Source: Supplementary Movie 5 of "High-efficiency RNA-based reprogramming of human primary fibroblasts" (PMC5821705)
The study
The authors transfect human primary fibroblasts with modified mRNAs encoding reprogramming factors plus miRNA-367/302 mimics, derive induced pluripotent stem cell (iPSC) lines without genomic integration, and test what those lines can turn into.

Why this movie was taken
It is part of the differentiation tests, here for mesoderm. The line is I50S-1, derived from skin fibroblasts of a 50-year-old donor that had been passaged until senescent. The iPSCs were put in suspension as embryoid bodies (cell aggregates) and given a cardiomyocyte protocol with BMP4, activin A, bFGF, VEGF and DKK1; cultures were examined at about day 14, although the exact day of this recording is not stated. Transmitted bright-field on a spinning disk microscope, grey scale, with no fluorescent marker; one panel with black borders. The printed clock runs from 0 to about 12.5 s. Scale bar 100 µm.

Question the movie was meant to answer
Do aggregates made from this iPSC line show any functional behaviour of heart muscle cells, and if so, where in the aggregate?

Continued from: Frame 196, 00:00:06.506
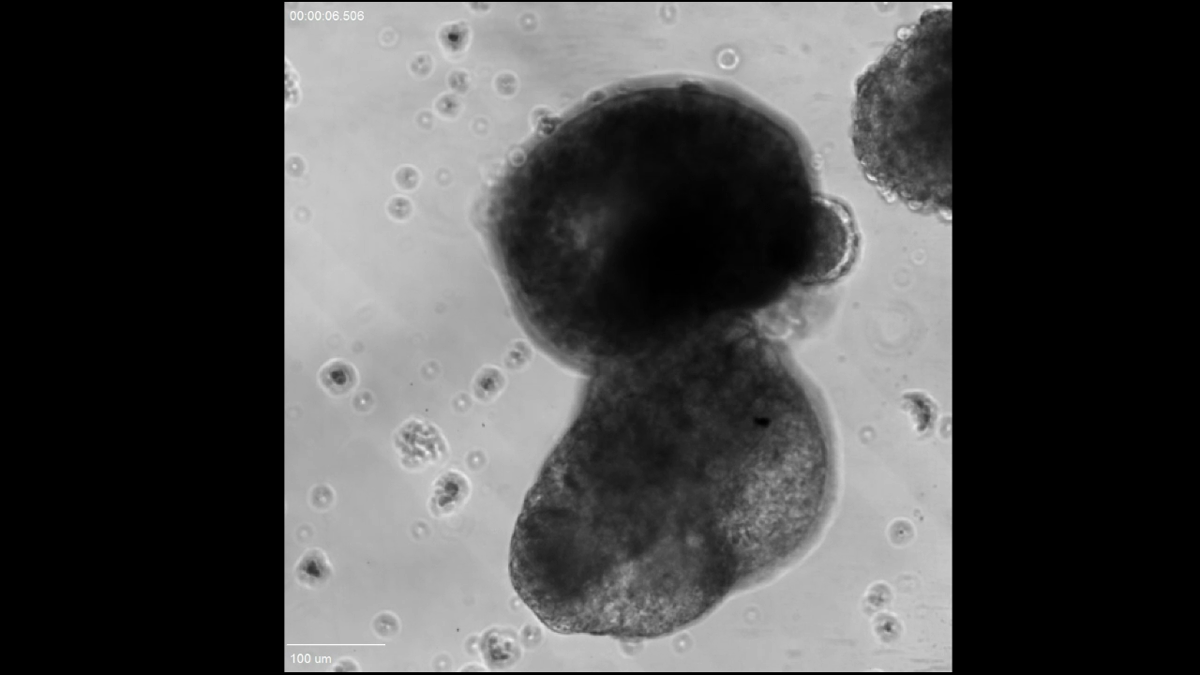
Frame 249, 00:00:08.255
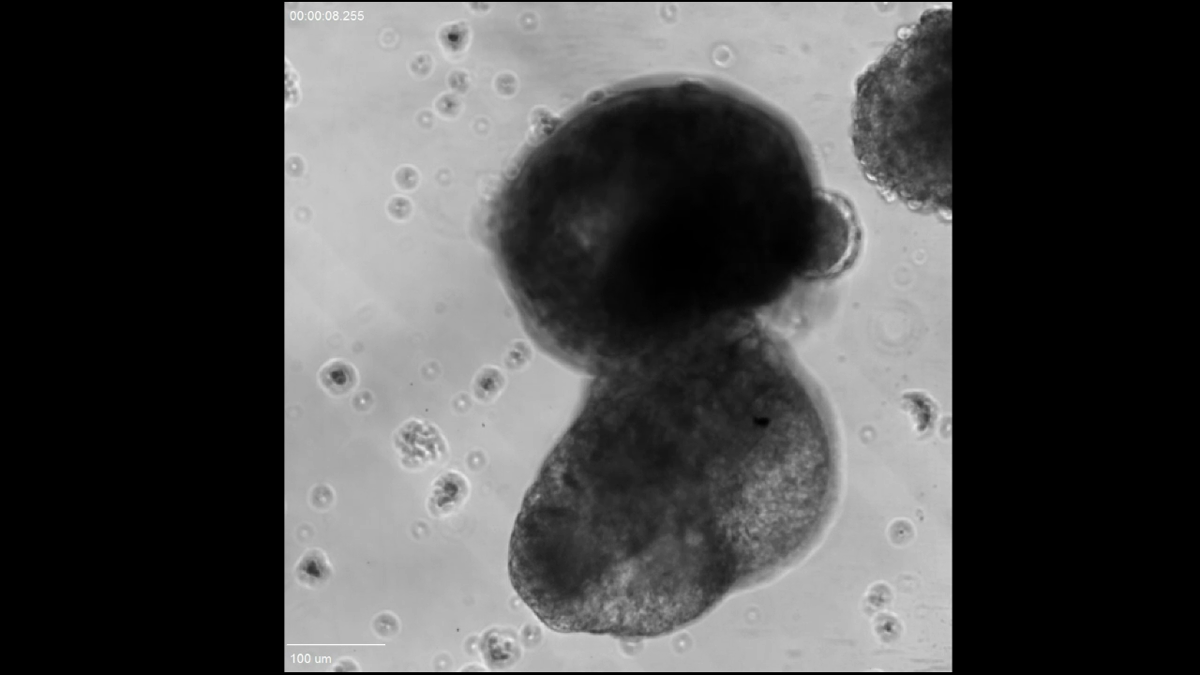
The aggregate contracts a fourth time, close to the predicted 8 s, so its pacemaker has now kept time through three intervals. After more than a second with no visible extra twitch, and with nothing yet moving at 8.0 s, the upper lobe turns within a quarter second. The bud rises about 4 µm, the cell attached to the opposite flank sinks about 10 µm toward the neck, and small cells there and the soft tissue beneath the bud blur. The neck's notch draws in by 3 to 4 µm and the lower lobe's flank nearest the neck bulges by about 3 µm, as strongly as in any earlier beat.

The similar stroke suggests that calcium stores refill and the same coupled cells recover between beats. Smooth muscle usually contracts more slowly, and skeletal muscle rarely keeps such a rhythm without nerves, so cardiomyocytes remain the best explanation. Beating iPSC-derived cardiomyocytes are often faster; immaturity or cooling on the microscope might slow these.

The lower lobe's flank moves outward rather than being drawn up toward the neck, so simple passive pulling does not explain it well. Its far end moves less than 1 µm and the separate aggregate stays still.

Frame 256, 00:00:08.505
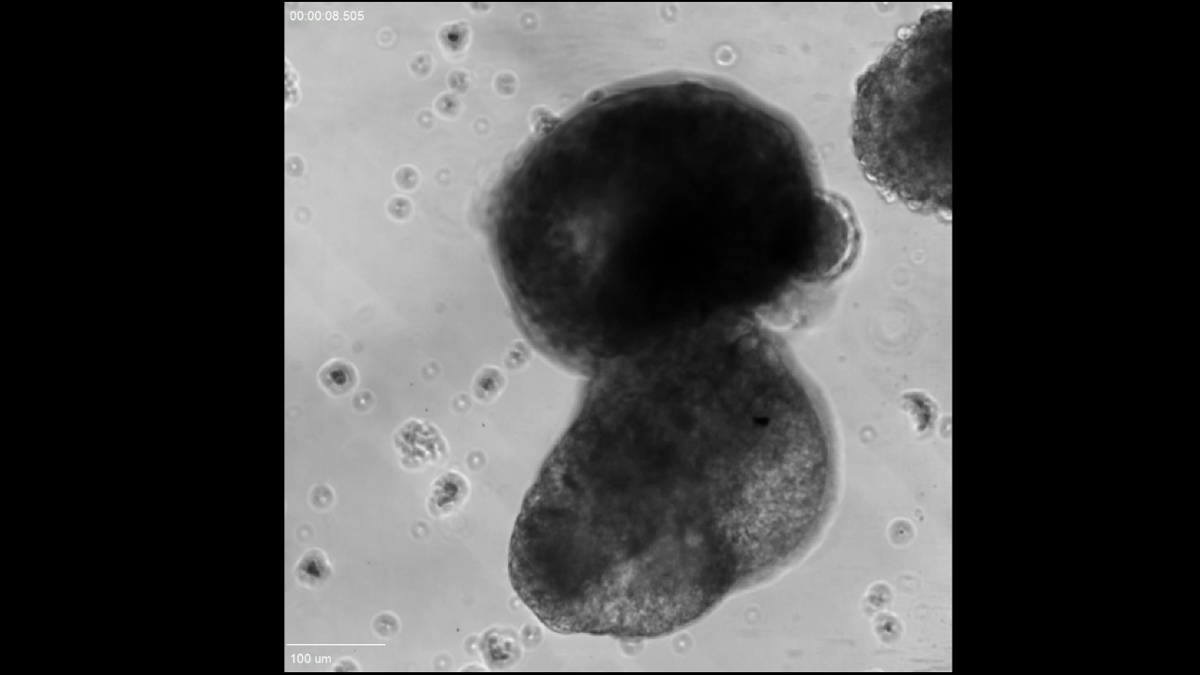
The upper lobe is at or just past its fourth peak and deforms in the unequal way seen in the second and third beats. Within a quarter second the bud drops only 1 to 2 µm and the soft tissue beneath it starts to refocus. Meanwhile the lower part of the opposite flank, the paler patch and the adjoining neck corner swing outward by roughly 4 to 8 µm. The pole farthest from the neck has not dropped; it rises by almost 1 µm, so the lobe is turning and widening while part of it may still be under tension. Small cells on the upper part of that flank stay blurred, so the roll has not fully reversed.

This phase now recurs at nearly matching times over three cycles, keeping the mean interval close to 2.5 s, about 24 beats per minute. Such repeatability favours one dominant pacemaker driving coupled cells, rather than several competing sites. The lower lobe's flank near the neck has already lost more than half of its bulge, ahead of the bud, which fits contraction that starts and ends first around the neck; its far end and the separate aggregate show no beat of their own.

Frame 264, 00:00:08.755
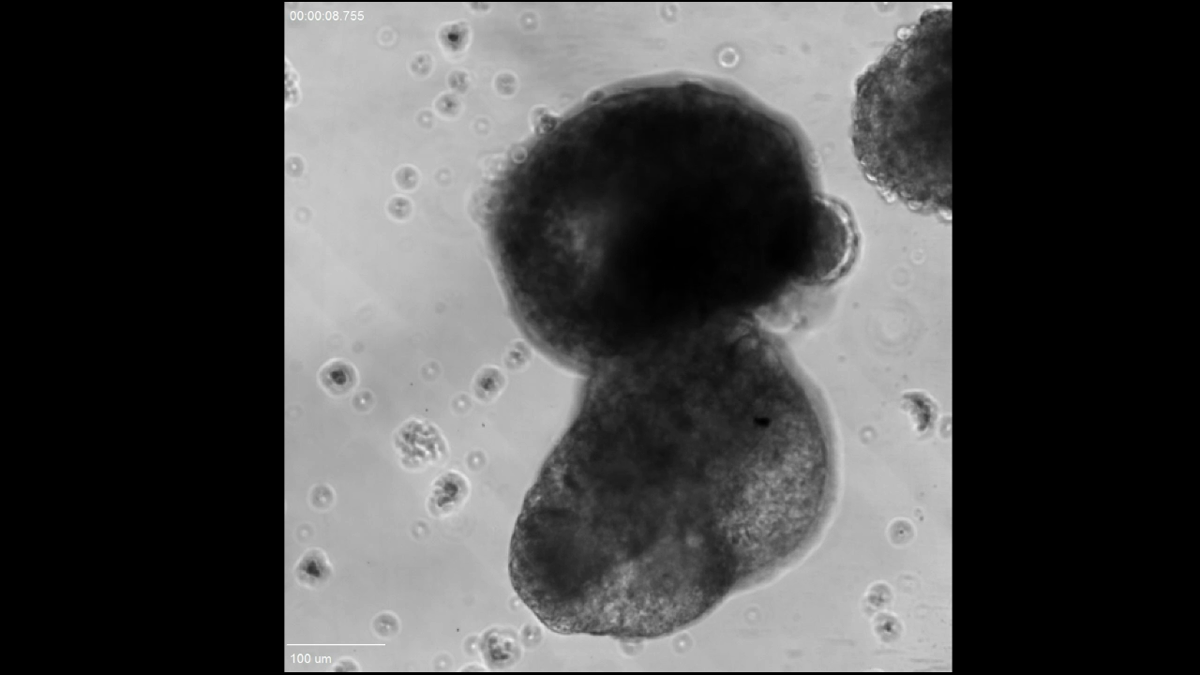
The upper lobe continues its fourth relaxation, but its two sides still move oppositely. Within a quarter second the bud drops about 4 µm, passing 1 to 2 µm below its resting level, and the small cells on the opposite flank sharpen again, so most of the roll has reversed. The lower part of that flank, the paler patch and the adjoining neck corner keep moving outward by another 1 to 4 µm and reach their widest position. This matches the third beat, where the sideways bulge outlasted the turn.

The pole farthest from the neck stays nearly level while the bud sinks, so the lobe is still turning and changing shape. Falling calcium is probably releasing cross-bridges, while the lagging flank could reflect slower elastic return or deeper cells that relax later; opaque tissue hides which. The loose cell above moves about 4 µm, probably in stirred medium. The neck-side flank of the lower lobe is back near rest, and the far end and the separate aggregate show no beat of their own, so each cycle ends at the neck before it ends in the upper lobe.

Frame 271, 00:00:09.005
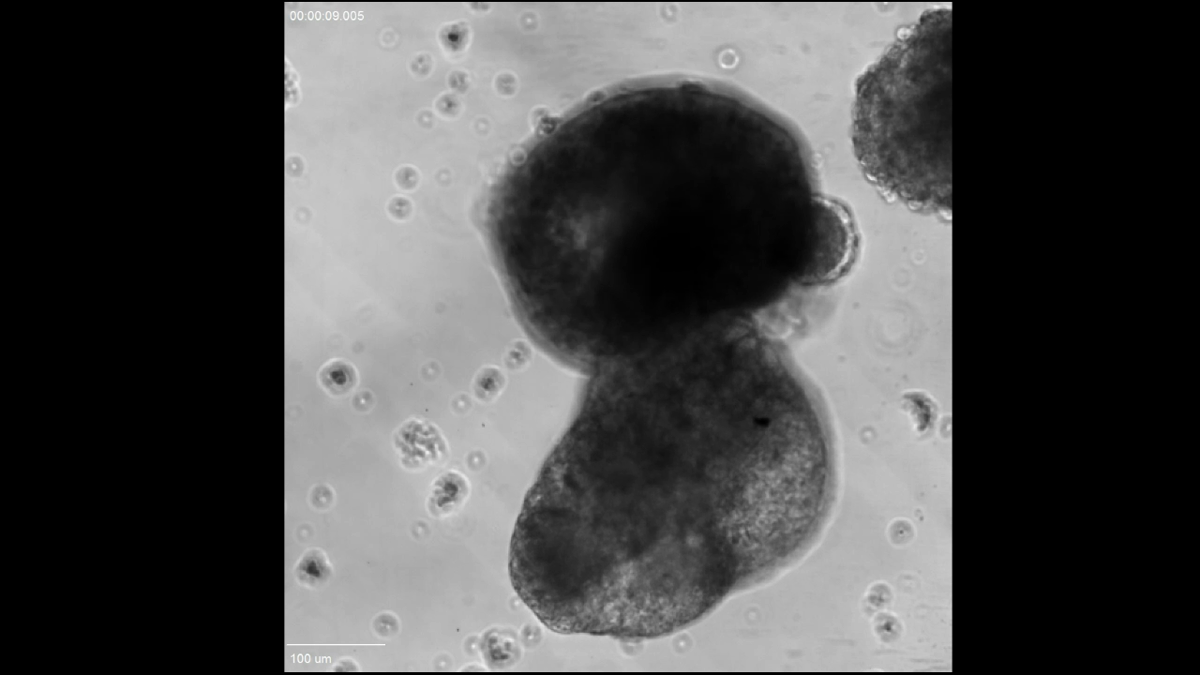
The upper lobe now enters the slower phase of its fourth relaxation, and the lagging flank recovers. Within a quarter second, the lower part of the flank opposite the bud moves inward by about 3 to 4 µm and the paler patch dims and moves back with it, away from the neck. A cell attached to the upper part of that flank has already made most of its swing and drifts only about 1 µm toward the neck. The pole farthest from the neck sinks slightly, and the bud has almost stopped, nearly 2 µm below its resting level.

This again puts the return of the bulge after the bud's recoil, as in the second and third beats. Some cells at the flank's edge lose sharpness even as the lobe settles, so the tissue is probably still rolling. Late-relaxing cardiomyocyte-like cells or slow viscoelastic return could each cause the lag. The soft tissue beneath the bud sinks back to rest; the lower lobe and the separate aggregate stay still. If pacing holds, the next beat should start near 10.5 s.

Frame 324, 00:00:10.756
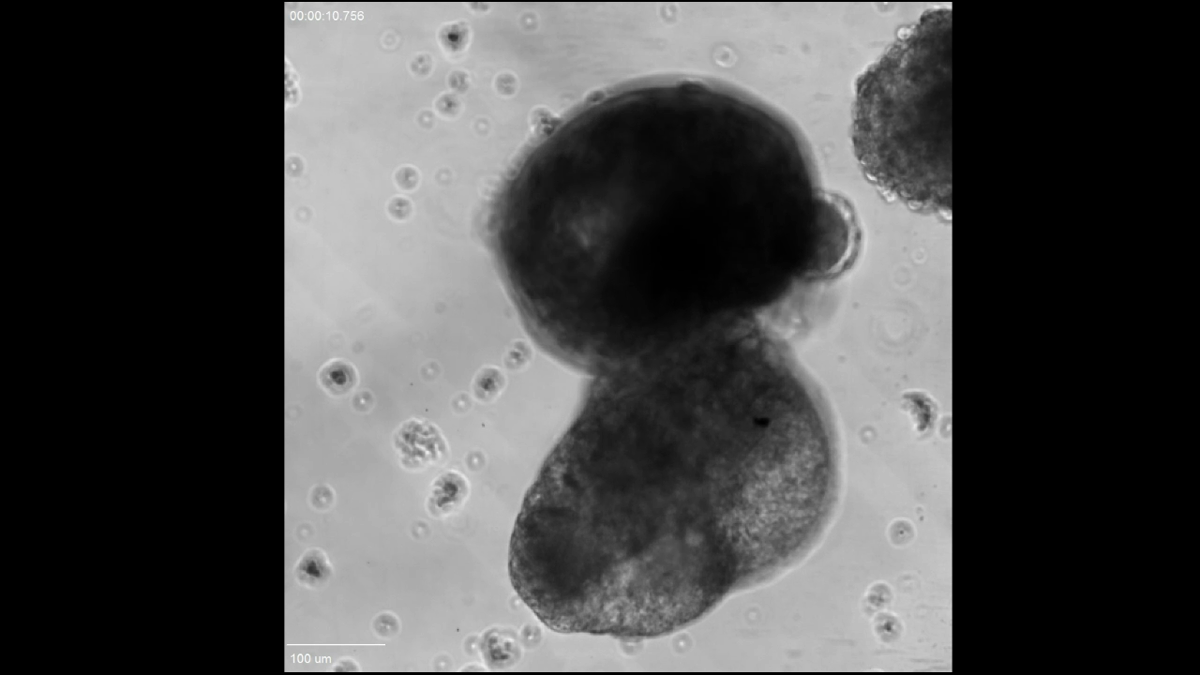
The aggregate contracts a fifth time, again close to the predicted moment. After it settles, the tissue stays quiet for about a second with no extra twitch and is still at rest at 10.5 s; a quarter second later the bud has risen 3 to 4 µm and the soft tissue beneath it has lost focus. Across all five onsets the mean interval is about 2.5 s, so a stable spontaneous pacemaker probably still drives the same coupled cells.

This stroke also shows the early deformation clearly. The neck's notch and the flank beside it move inward by roughly 3 to 5 µm, the lower lobe's flank nearest the neck bulges by about 3 µm, and the upper lobe turns: the cell attached high on the flank opposite the bud is carried about 10 µm toward the neck as the bud rises. The pole stays nearly level and the lobe's projected area does not shrink, so the force seems to act around the neck, with the upper lobe swung about it. Shortening cardiomyocyte-like cells in the neck would explain this most simply, though cells in the opaque core cannot be excluded.

The loose cell above shifts and defocuses, probably in displaced medium. The lower lobe's far end moves less than 1 µm and the separate aggregate stays still.

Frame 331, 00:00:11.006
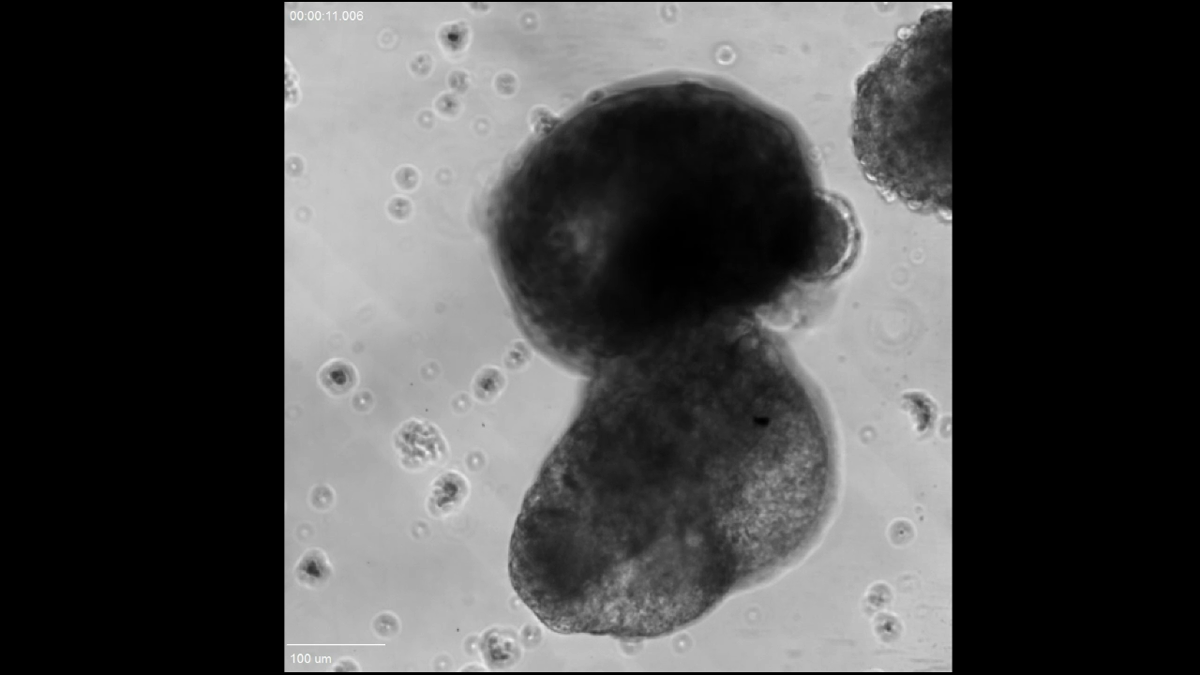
The upper lobe reaches the turning point of its fifth beat, and different parts of it are in different phases. Within a quarter second the lower part of the flank opposite the bud, the paler patch and the adjoining neck corner swing outward by roughly 3 to 8 µm, reversing the inward stroke, and the cell attached higher up swings back by about 9 µm, while the bud stays nearly level. The pole rises about 1 µm and the lobe widens by about 1%.

The border on the bud side becomes more angular just now, which suggests that tissue there is still under tension. Cells on one side may therefore still be shortening while the other side recoils or is pushed out; slightly delayed activation through gap junctions or uneven stiffness could explain this. The bud fell 3 to 4 µm at this step of the first beat and progressively less in each later one, so the recording is catching each beat slightly earlier in its course. The cycle is probably a few hundredths of a second longer than 2.5 s, with no sign that the beat itself is changing.

The lower lobe's flank near the neck has already eased halfway back, ahead of the bud; its far end and the separate aggregate show no beat of their own.

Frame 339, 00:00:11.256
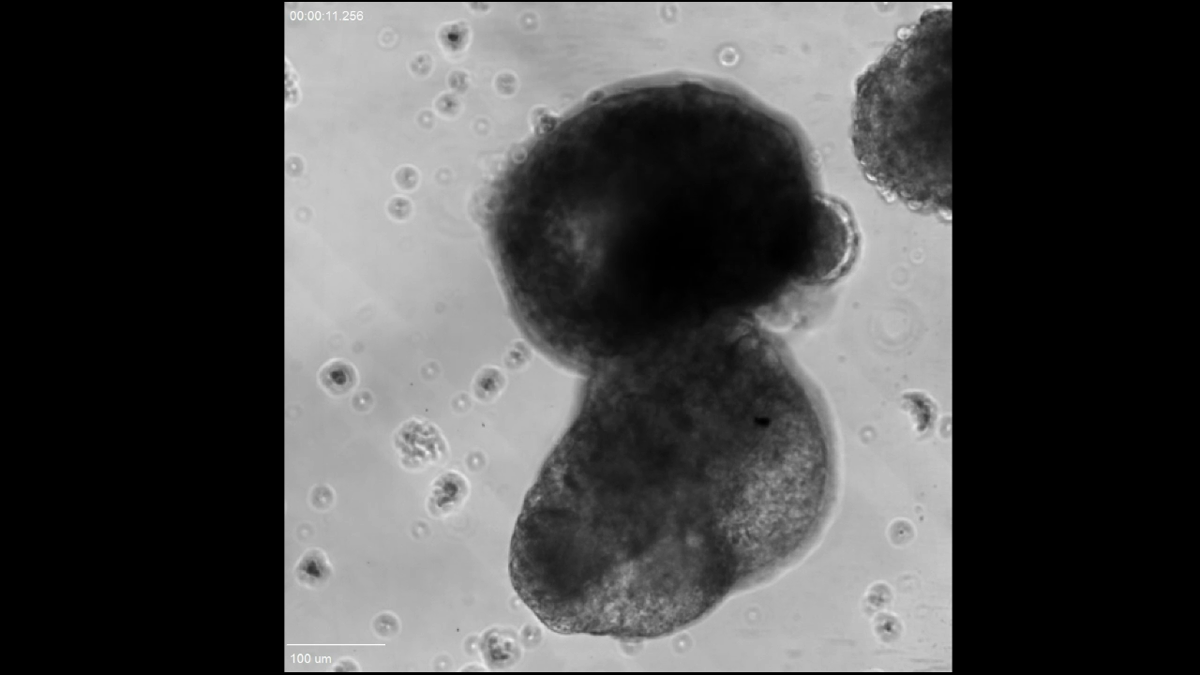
The upper lobe is now clearly relaxing from its fifth beat, and the bud side, which held its level a moment ago, lets go. Within a quarter second the bud sinks about 4 µm toward the neck, to about 1 µm below its resting level, and small cells on the opposite flank sharpen, so much of the roll reverses. The paler patch, the lower flank and the adjoining neck corner do not return inward; they move another 1 to 4 µm farther out, while the pole stays nearly level.

This stage closely matches the fourth beat 2.5 s earlier, so the lag between turn and bulge is reproducible. Calcium is probably being cleared and cross-bridges are detaching, with the bulging flank delayed by slow elastic return or later-relaxing cells. The still-angular border near the bud fits incomplete recovery.

The loose cell above moves about 3 to 4 µm, probably in stirred medium. The neck-side flank of the lower lobe is nearly back to rest, while the far end and the separate aggregate show no beat of their own; visible motion is now confined to the upper lobe and its attached neck.

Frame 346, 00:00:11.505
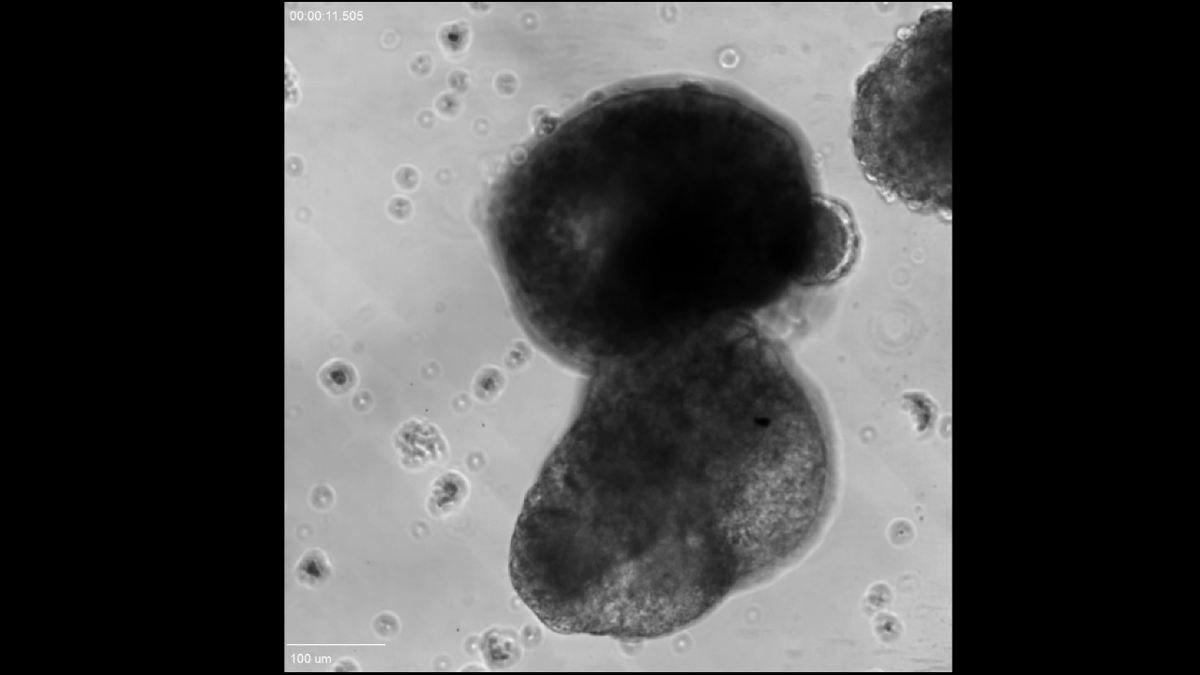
The upper lobe enters the slow phase of its fifth relaxation, and the lagging flank starts to return. The lower part of the flank opposite the bud moves inward by 2 to 4 µm and the paler patch dims and moves away from the neck, while the cell attached higher on that flank barely moves. The bud sinks only about 1 µm more and reaches its lowest point, about 2 µm below its resting level. Small cells at the flank's edge blur slightly again as the soft tissue beneath the bud sinks, so the lobe is probably still rolling.

The fourth beat reached this same stage 2.5 s earlier, so even late recovery is reproducible. Consistent tissue mechanics, with cross-bridges probably detaching at a similar pace each time, would explain this; the movie cannot separate slow elastic return from late-relaxing cardiomyocyte-like cells.

The loose cell above drifts slightly toward the lobe. The lower lobe and the separate aggregate remain still. At this rhythm, the next contraction is due near 13 s, after the recording ends.

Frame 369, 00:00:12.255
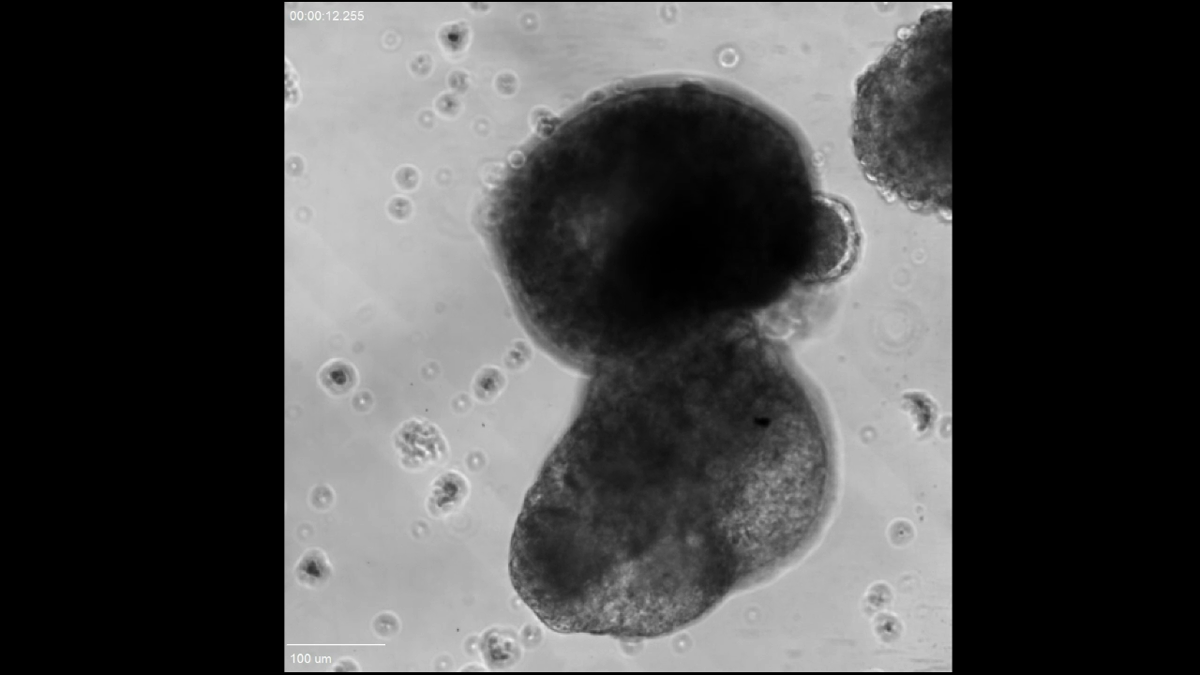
The upper lobe finishes its fifth relaxation and then rests. Within the first quarter second the flank opposite the bud completes its return: its lower border and the paler patch move inward by about 2 µm, the attached cell settles about 3 µm toward the neck, and small cells at the edge sharpen. The bud, which had sunk below its resting level, rises back by about 1.5 µm, so the lobe's rebound ends as a small turn in reverse. For the next half second nothing clearly moves.

In this rest, calcium is probably low and pacemaking cells are depolarising unseen toward the next beat.

Five similar beats at about 24 per minute support functional, coupled cardiomyocytes in this aggregate. In the first three beats, where the recording happened to catch an onset, the neck and the neighbouring flank of the lower lobe were among the first parts to move and the upper lobe developed most of its motion afterwards, so contractile cells in or near the neck are the best guess. The lower lobe's far end and the separate aggregate never visibly beat, so cardiac differentiation was probably uneven, although quiescent or weakly contracting cardiomyocytes there remain possible. Troponin staining or calcium imaging could settle identity and origin.

